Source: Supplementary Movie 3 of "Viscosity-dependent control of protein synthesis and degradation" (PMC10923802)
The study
The authors use cycling extracts of Xenopus laevis eggs, a nearly undiluted cell-free cytoplasm, and dilute or concentrate them to test how the concentration of cytoplasmic macromolecules affects what the cytoplasm does. Dilutions are made with an essentially protein-free filtrate (10 kDa cutoff) of the same kind of extract; undiluted extract is called 1x.

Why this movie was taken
It is part of the basic description of how diluted extracts behave, and shows the two strongly diluted samples at higher magnification. Left panel, 0.2x extract; right panel, 0.3x extract, both diluted from 1x. Grey signal is SiR-tubulin (200 nM), a fluorescent microtubule stain; brighter means more stained microtubules. Intensities were rescaled to improve visibility. A thin layer of extract lies in a 96-well plate under mineral oil, imaged by inverted epifluorescence. The methods give one frame every 2 min; no clock is printed, so the interval between movie frames is not confirmed. Scale bar 1 mm.

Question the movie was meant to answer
How are microtubules arranged in extract at these two dilutions, and does the arrangement or the signal change over time?

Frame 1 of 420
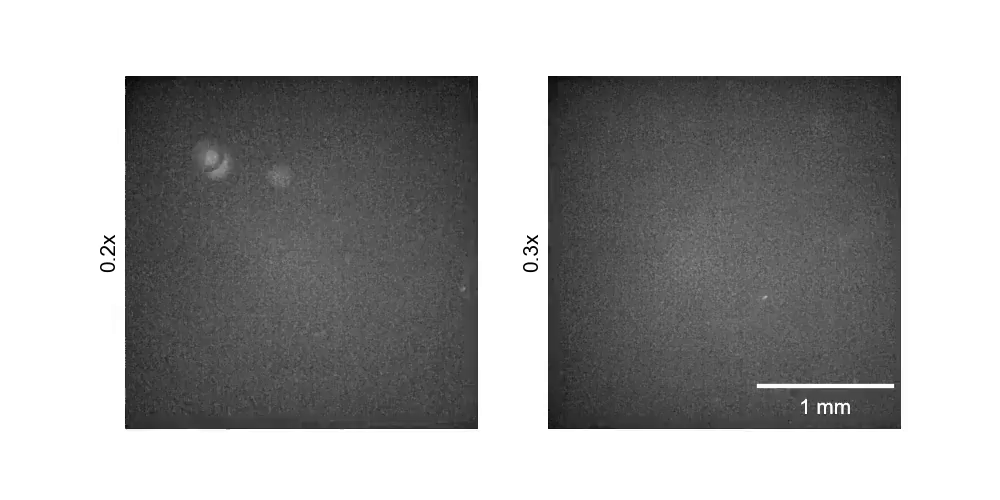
Each well holds egg cytoplasm without cells: tubulin, motors, membranes, mitochondria and the cell-cycle machinery of a frog egg, here diluted to a fifth or about a third of its normal macromolecule concentration. In undiluted cycling extract, cyclin B synthesis and APC/C-driven destruction make Cdk1 activity rise and fall. Microtubules grow in interphase, often as asters that motors and membranes help organise into cell-like compartments, and active Cdk1 makes them shorter and more dynamic at mitosis. Dilution with protein-free filtrate lowers tubulin, nucleators, motors and regulators together while roughly keeping small molecules and ions, so the test is whether the remaining proteins can still polymerise, organise and cycle.

At the start, neither dilution shows organised microtubules. SiR-tubulin signal is diffuse and finely grained, without asters, bundles or compartment borders; the broad central brightening is probably uneven illumination. Tubulin may be largely unpolymerised, or short microtubules may be scattered below the resolution of this view. The few rounded bright bodies in 0.2x lack radiating fibres and are probably droplets or aggregates rather than asters. Rescaled intensities prevent comparing polymer amounts between the wells, and one frame cannot reveal the cell-cycle phase.

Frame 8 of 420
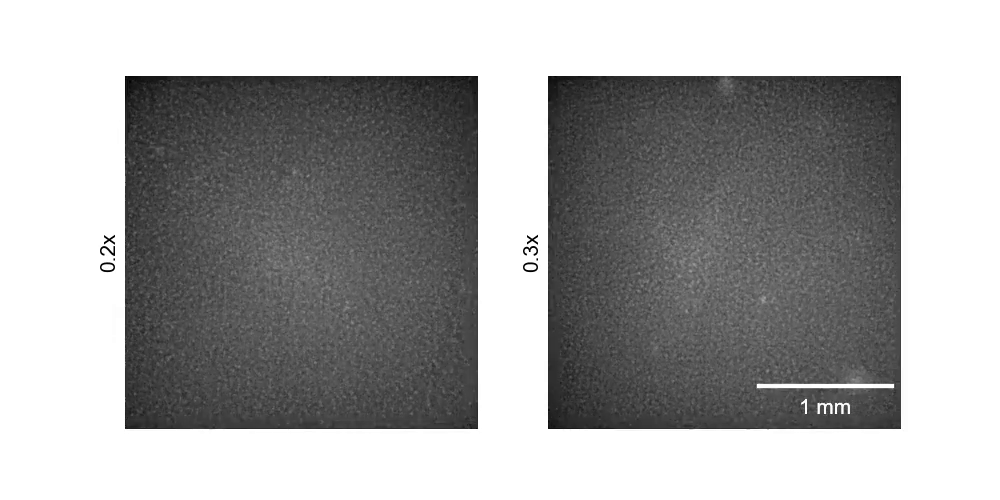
Neither dilution has built organised microtubules yet, but stained material in both is clumping. The nearly even SiR-tubulin signal has coarsened step by step into a mottled texture spread across each well, with grains tens of micrometres across. Short polymers nucleating and clustering at many scattered sites as the extract warms could produce it; in other egg extracts assembly starts over minutes, which fits the roughly 14 min elapsed. Clumping or settling of stained membranes would look similar, and since no individual fibres are resolved, the texture alone does not show that tubulin is polymerising.

No large asters or compartment borders have formed. In 0.3x, two hazy brighter patches have appeared near the edges of the view; they could be early microtubule clusters or out-of-focus aggregates. In 0.2x, one rounded body drifted out of view and the other vanished abruptly while nearly stationary, which favours droplets or bubbles over cytoskeletal structures. No cell-cycle oscillation is visible yet.

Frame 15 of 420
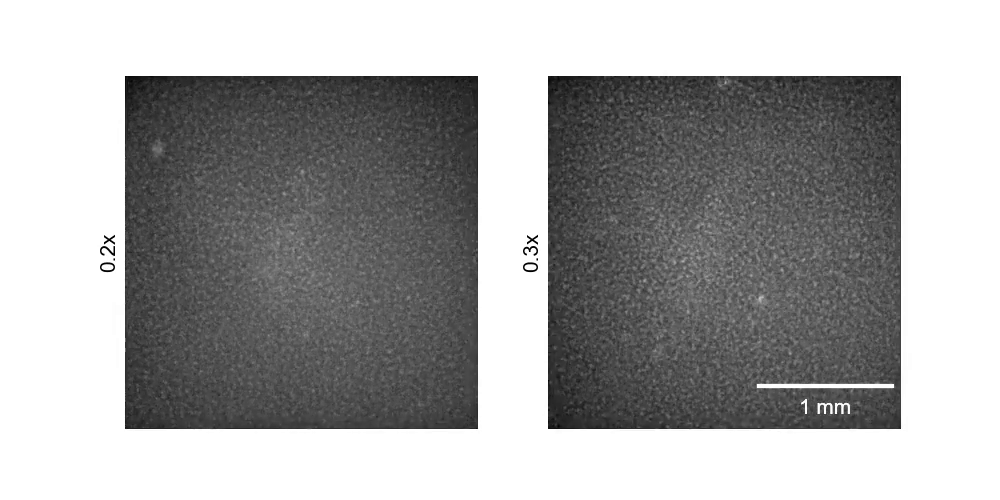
The 0.3x extract assembles microtubules and then loses most of them. SiR-tubulin haze builds from frame 9 to 13 as an elongated central patch and rounded clouds, one spreading around a persistent compact spot. By frame 14 the clouds have largely faded across the millimetre-wide view, and at frame 15 mainly compact spots remain. The earlier edge patches fade too, so they were probably microtubule clusters rather than aggregates.

Slow growth followed by fast, widespread loss is what Cdk1 activation at mitotic entry would produce, by raising microtubule catastrophe and severing. That is a guess until the clouds return. A focus change is an unlikely cause, because the grainy texture stays sharp through the loss. That texture outlasts the clouds and keeps coarsening, so it is probably not mainly microtubules but perhaps clumping membranes or organelles.

In 0.2x, one small focus brightens gradually without collapsing, suggesting weaker or later assembly, and the wells are not in step.

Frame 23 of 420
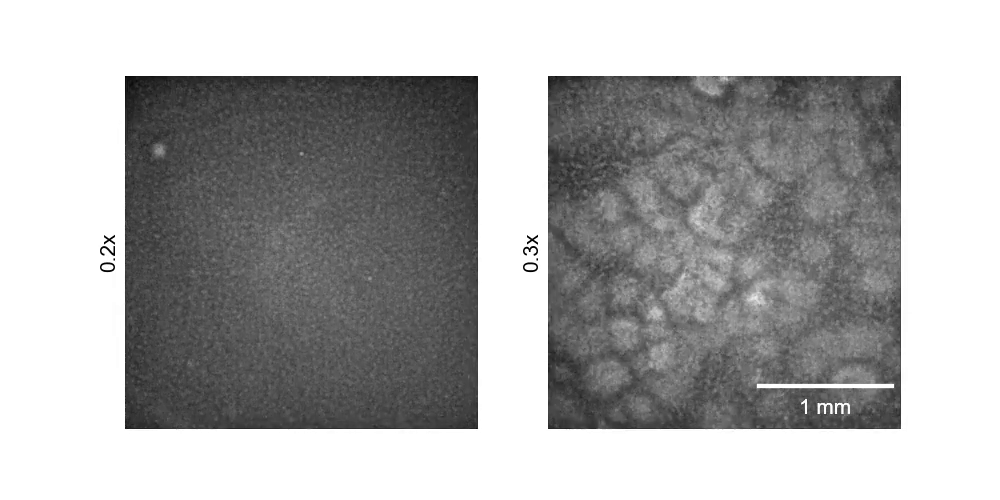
The 0.3x extract rebuilds its microtubules as a field of growing asters that meet and divide the cytoplasm into compartments. Faint SiR-tubulin haze returns by frame 16, many foci and an irregular central patch appear by frame 18, and rounded clouds then expand in place. Some gain about 100 µm in radius by frame 23, roughly 10 µm/min, about half the 20–22 µm/min of asters in undiluted egg extract (PMC5207775). Neighbours now abut along dark borders. In other egg extracts, antiparallel overlaps at such borders recruit proteins that limit growth, and dynein draws membranes inward; either may act here.

Growth resumes at the persistent spot and along the former central patch, so nucleating sites probably survived the loss. This return strengthens the mitosis-then-interphase reading, though Cdk1 was not measured.

The 0.2x extract goes through a fainter version of the same first rise and loss, some 12–14 min later: an elongated central haze builds to frame 18, is gone by 21, and is only just returning at 23. The clock therefore probably runs here too, but on a delay and with too little polymer to form an aster field yet.

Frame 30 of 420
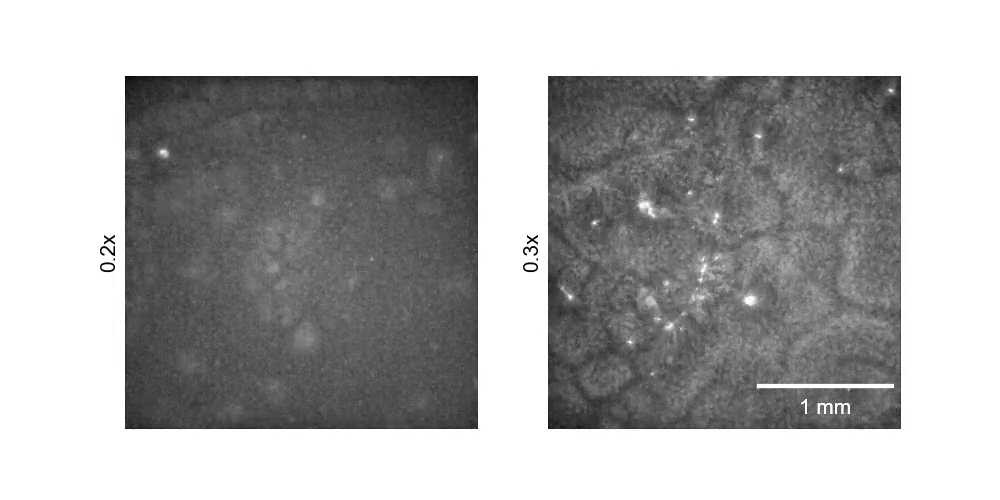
The 0.3x extract moves from aster growth to gathering microtubules into compact, fibre-fringed foci. Small intense SiR-tubulin spots appear within the former central patch by frame 25 and multiply by frame 27. The diffuse cluster in the upper left and the persistent spot then condense, while the surrounding cytoplasm darkens. Motors probably drive this, since growth alone would not clear the surroundings, but which ones is open. Dynein could pull minus ends and membranes inward; in undiluted egg extract, bright foci within depleted zones can instead gather plus ends, needing the kinesin MKLP2 and Aurora B but not dynein (PMC12516129). Local bundling or stain accumulation could add to the brightness. Haze and borders persist between foci, with broader compartments away from the cluster, so this is not the widespread loss seen at frame 14.

The 0.2x extract reassembles more strongly than before its loss: points and an elongated central patch emerge at frames 24–25 where the earlier haze lay, then spread into soft clouds, some about 100 µm in radius. Its assembly was therefore delayed rather than blocked by scarce tubulin or nucleators. Most clouds remain separate, but its early focus shrinks and brightens, hinting at the same inward gathering.

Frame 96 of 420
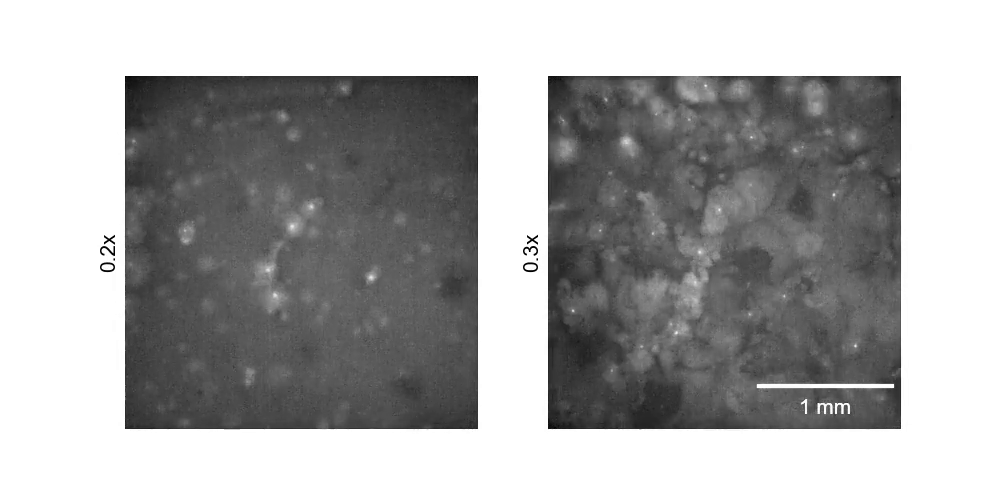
The 0.3x extract runs through two more rounds of microtubule loss and regrowth, so it is cycling. After frame 30 the broad haze thins without clearing, thickens again to about frame 51 and then gathers into bright clusters, leaving large dark zones by 56–60. Most of it dissolves across the well within about 12 min, around frame 60. New rings and rounded clouds appear by 67, contract into brighter bodies by 85, and fade again over frames 88–96. At frame 96 the centre is near its dimmest while small clouds already return at the top. The first long round lasts about 47 frames and the second about 34, roughly 94 and 68 min. Rapid, well-wide loss after slow assembly and contraction fits Cdk1 activation ending interphase, though Cdk1 is not measured. Each loss starts near the top edge and reaches the centre last, with regions only minutes apart. The central cluster outlasts both, probably as stable bundles or gathered membranes.

In 0.2x, the elongated patch has already condensed into a chain of foci by frame 34 while its haze clears. The chain brightens through frame 85, and scattered smaller foci join it. Foci then dim together over frames 88–96 but stay visible, a weak first sign that this well may lose microtubules collectively as well.

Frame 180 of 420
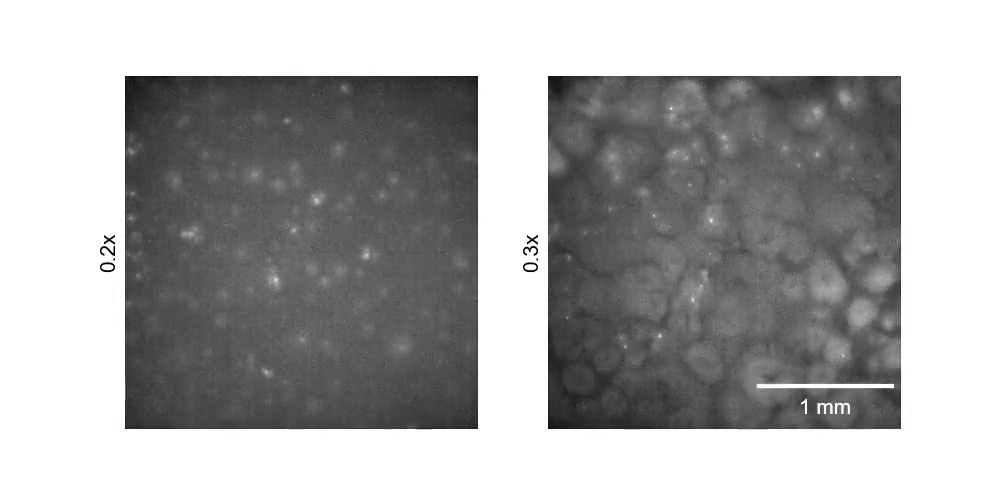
The 0.3x extract now repeatedly disassembles and rebuilds its microtubules at a steady pace, and has tidied itself into packed, rounded compartments with centres roughly 200 µm apart where irregular clouds and cleared zones lay at frame 96. SiR-tubulin clouds in the upper part fade by frames 173–176 and the centre by 180, while those at the lower right are still bright and small foci already reappear above. Earlier losses centre on frames 123 and 151, so one round now takes 28 frames, or 56 min.

The loss crosses the well as an ordered sweep at about 100 µm/min, slower than the 125–140 µm/min of the two rounds before. It resembles the Cdk1 mitotic waves known from undiluted extract but outruns their roughly 60 µm/min (PMC11237086). Neighbouring regions may therefore be firing at slightly different phases rather than triggering one another; Cdk1 is not measured here.

The 0.2x extract also cycles. Its foci brighten by 105, fade across the well at 148, return as soft clouds by 154 and sharpen into foci by 172, before starting to fade again by 180. The chain has meanwhile broken into separate foci, and the whole set is spaced more evenly than chance, but they remain too sparse to form abutting compartments.

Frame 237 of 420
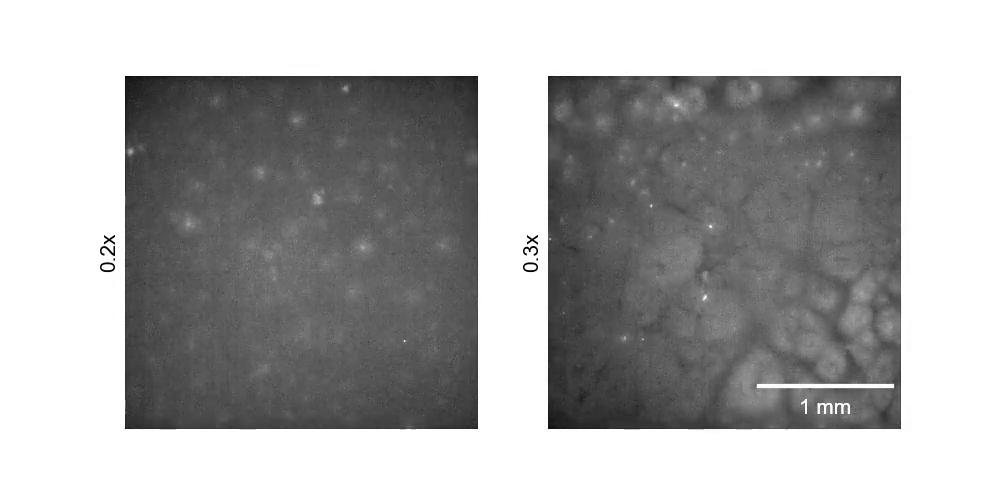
The 0.3x extract keeps cycling at the same pace, 28 frames (56 min) per round, so its clock has neither stalled nor slowed. Small SiR-tubulin foci at frame 212 spread into clouds, which fill most of the well by 219 and then draw into brighter bodies with dark gaps by 230. Loss is faster: the top fades by 233 and the centre by 237, when only the lower right still holds dense clouds. Slow assembly, contraction and abrupt loss fit interphase ending in Cdk1 activation. This front covers roughly 90 µm/min, still somewhat faster than mitotic waves in other egg extracts, so it may partly reflect phase-shifted neighbouring regions rather than a self-propagating wave. Compact spots and some compartments keep their places, probably because organising material survives disassembly.

The 0.2x extract runs the same cycle more slowly. Its foci dim at 189, return as soft clouds by 196, spread into haze, sharpen at 212–215, almost vanish by 230 and return as soft clouds by 237. Successive losses lie about 41 frames (82 min) apart, against 28 in 0.3x. The left side fades several frames ahead of the middle. The cycle therefore runs even where microtubules stay too sparse for abutting compartments.

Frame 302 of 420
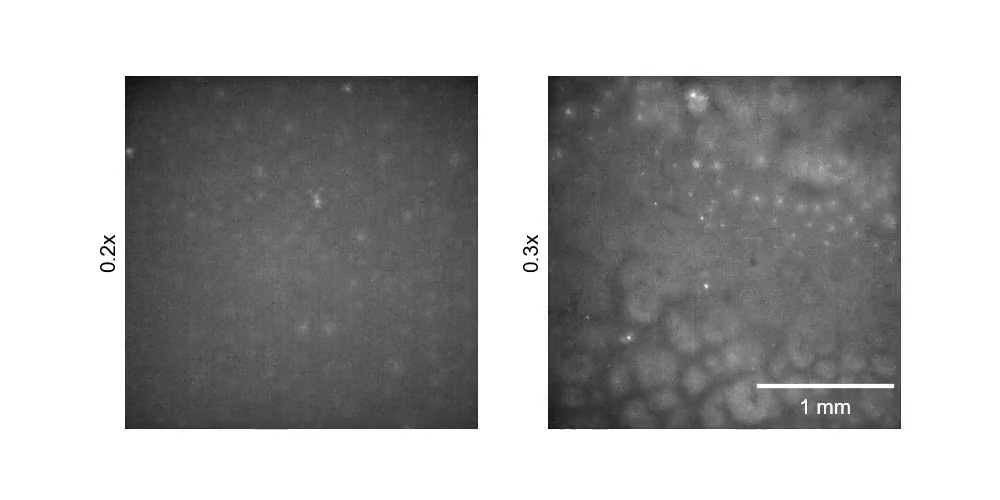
The 0.3x cytoplasm now cycles as an ordered sequence: SiR-tubulin foci appear, spread into clouds and contract into compartments, which then dissolve, each region running later than the one above it. One such loss passes around frame 267. Clouds fill the well again by frame 280 and separate into rows of compartments by 287–291. Loss then sweeps downward from the upper right at about 65 µm/min, and new foci follow behind it from frame 298. A wave of Cdk1 activation, followed by APC/C-driven exit, would explain these paired fronts. The speed now matches the roughly 60 µm/min of self-propagating mitotic waves in other egg extracts (PMC11237086), which makes coupling between regions more likely, though phase-shifted local clocks could look alike.

The last compartments now span the bottom rather than the lower right, so the leading region has probably shifted. Losses are now 32–33 frames apart, so the period has lengthened from 28 to about 65 min. Many compartments are smaller and more alike, about 150–220 µm, suggesting more organising centres.

In 0.2x, dozens of evenly spaced foci peak at 253, fade by 270, peak again near 291 and have mostly faded by 302. The clock persists at about 40 frames (80 min) per round, with still no abutting compartments.

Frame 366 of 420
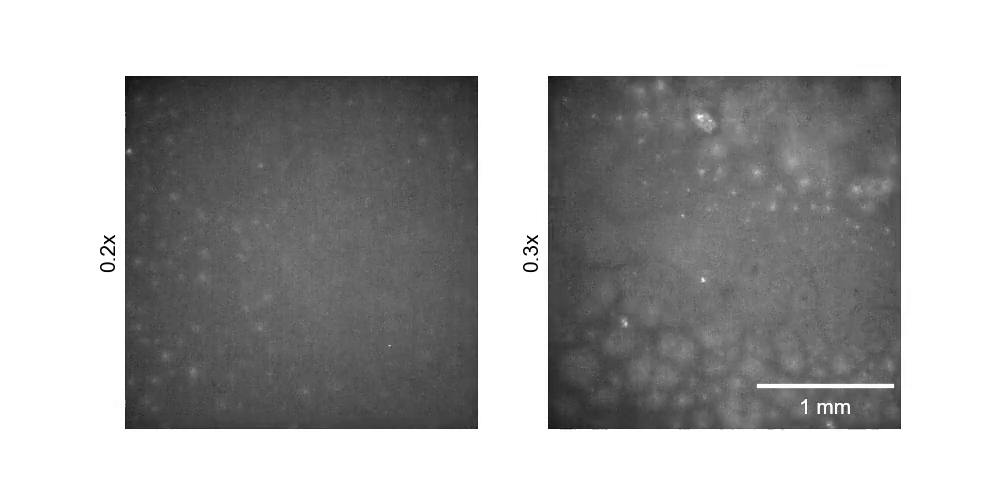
The 0.3x cytoplasm still cycles, now steadily at about 32 frames (64 min) per round: losses centre on frames 332 and 364. SiR-tubulin foci spread downward from 337 to 344 and grow into clouds that become packed compartments by 351–355. Loss then follows the same path from the upper right, and new foci appear behind it by 362. Both fronts cover about 65–70 µm/min, scarcely changed since the last rounds. A front that stops slowing is what self-propagating Cdk1 waves would give, with activation and inactivation travelling as a pair, although phase-shifted local clocks remain possible. The top body and central spot outlast the loss, so they probably contain stable bundles or aggregates.

In 0.2x, foci bottom out near 310, peak across the well near 331 and fade by 348–352. A weak brief set appears at 356, spreads into haze by 360, and sharper foci then form mainly on the left by 366. The left side also fades first, so it probably runs ahead of the middle rather than nucleation failing elsewhere. The central focus disappears after 348, through dissolution or drift. Losses about 40 frames (80 min) apart show a slower clock than in 0.3x.

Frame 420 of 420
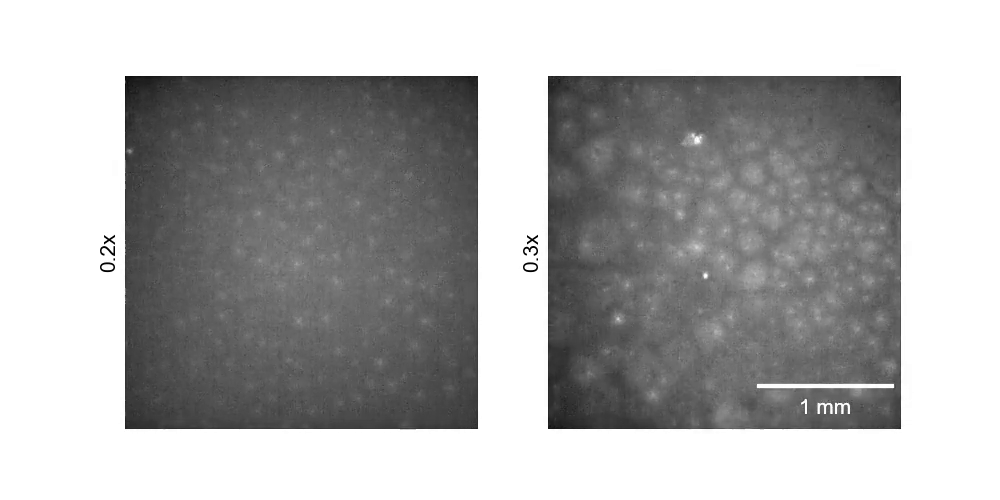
The 0.3x cytoplasm completes another round: compartments dissolve downward by about 402 while new asters start at the top by 395 and reach the bottom by 409. The loss centres on frame 398, about 34 frames after the one before. Both fronts keep similar order and a speed near 66 µm/min, as expected if Cdk1 switches on and then off in a travelling sequence. SiR-tubulin clouds merge into broad haze by 405–409, then resolve into packed compartments by 420, probably as motors gather microtubules and membranes inward. The top is already fading, so the next loss has probably begun.

The 0.2x extract finishes its own slower round: foci spread across the well by 373 and are lost by 389. It then repeats its two-step assembly. Weak, brief foci at 395–398 blur away by 402 while total signal stays high, so the polymer has probably spread into haze rather than been lost, and dozens of foci sharpen by 413–420. The losses at 349 and 389 are 40 frames (80 min) apart, confirming a slower clock than in 0.3x. After 14 h both dilutions still reorganise microtubules, but only 0.3x forms abutting compartments.

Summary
Egg cytoplasm diluted to 0.3x still polymerises tubulin, gathers microtubules into compartments, and takes them apart again in a repeating cycle. After a weak first rise and fall (frames 9–15), asters grow and meet by frame 23. Twelve more losses follow, centred near frames 61, 95, 123 and so on to 398. The first round lasts about 47 frames and the second 34; rounds then settle at 28 and later lengthen to 32–34 (56, then 64–68 min at the 2 min per frame confirmed by the paper's companion movie). Growth, contraction and abrupt loss fit interphase followed by Cdk1 activation, but Cdk1 was not measured. The 0.2x extract cycles too, later and more slowly. A faint haze is lost at frame 21, a few foci then grow until about 85, and losses near 97, 147, 189, 230, 270, 310, 349 and 389 settle at about 40 frames (80 min) apart.

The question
The movie answers clearly for both arrangement and timing. In 0.3x, microtubules form asters that abut as compartments (frame 23), become irregular and patchy (60–96), then reorganise into packed compartments (168, 287–291, 420). SiR-tubulin signal rises and falls repeatedly, with losses moving across the well (180, 237, 302, 402). In 0.2x, microtubules form separate foci that never fill the space. Each mature round has two steps: soft clouds that spread into haze (237, 398), then sharper foci (253, 413–420), before loss. Rescaled intensities prevent comparison of polymer amounts, one well per dilution shows no variability, and individual microtubules are unresolved.

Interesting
Loss in 0.3x is nearly simultaneous at first (about 250 µm/min at frame 61), slows every round to about 65–75 µm/min by 267–300, and then stays there. Trigger waves in other egg extracts travel at about 60 µm/min (PMC11237086), so phase differences between local clocks may have given way to self-propagating waves. The slowing is secure in this well, the cause a guess; image Cdk1 activity, or place a barrier across the well.

Compartments in 0.3x return at nearly the same places: the interphase pattern correlates at about 0.55–0.6 with the next round and is near zero when shifted. Membranes or organelles may hold position while microtubules disassemble. I am fairly confident of the pattern, not the cause; label membranes and mitochondria, or gently mix the extract during a loss.

The rhythm changes with time and dilution: 0.3x rounds shorten and then lengthen, its low-signal phases widen from about 7 to 11 frames, and 0.2x runs more slowly. Energy decline or slower cyclin synthesis or destruction could contribute; use a Cdk1 FRET sensor, with energy mix added late.

Organisation becomes finer: 0.2x replaces its chain with about a hundred foci spaced more evenly than chance, and 0.3x compartment spacing falls from about 200 µm mid-movie to about 170 µm. Organising centres may multiply or large aggregates disperse. Confidence is moderate, because drift and focus could contribute; track γ-tubulin, and inhibit dynein or MKLP2.

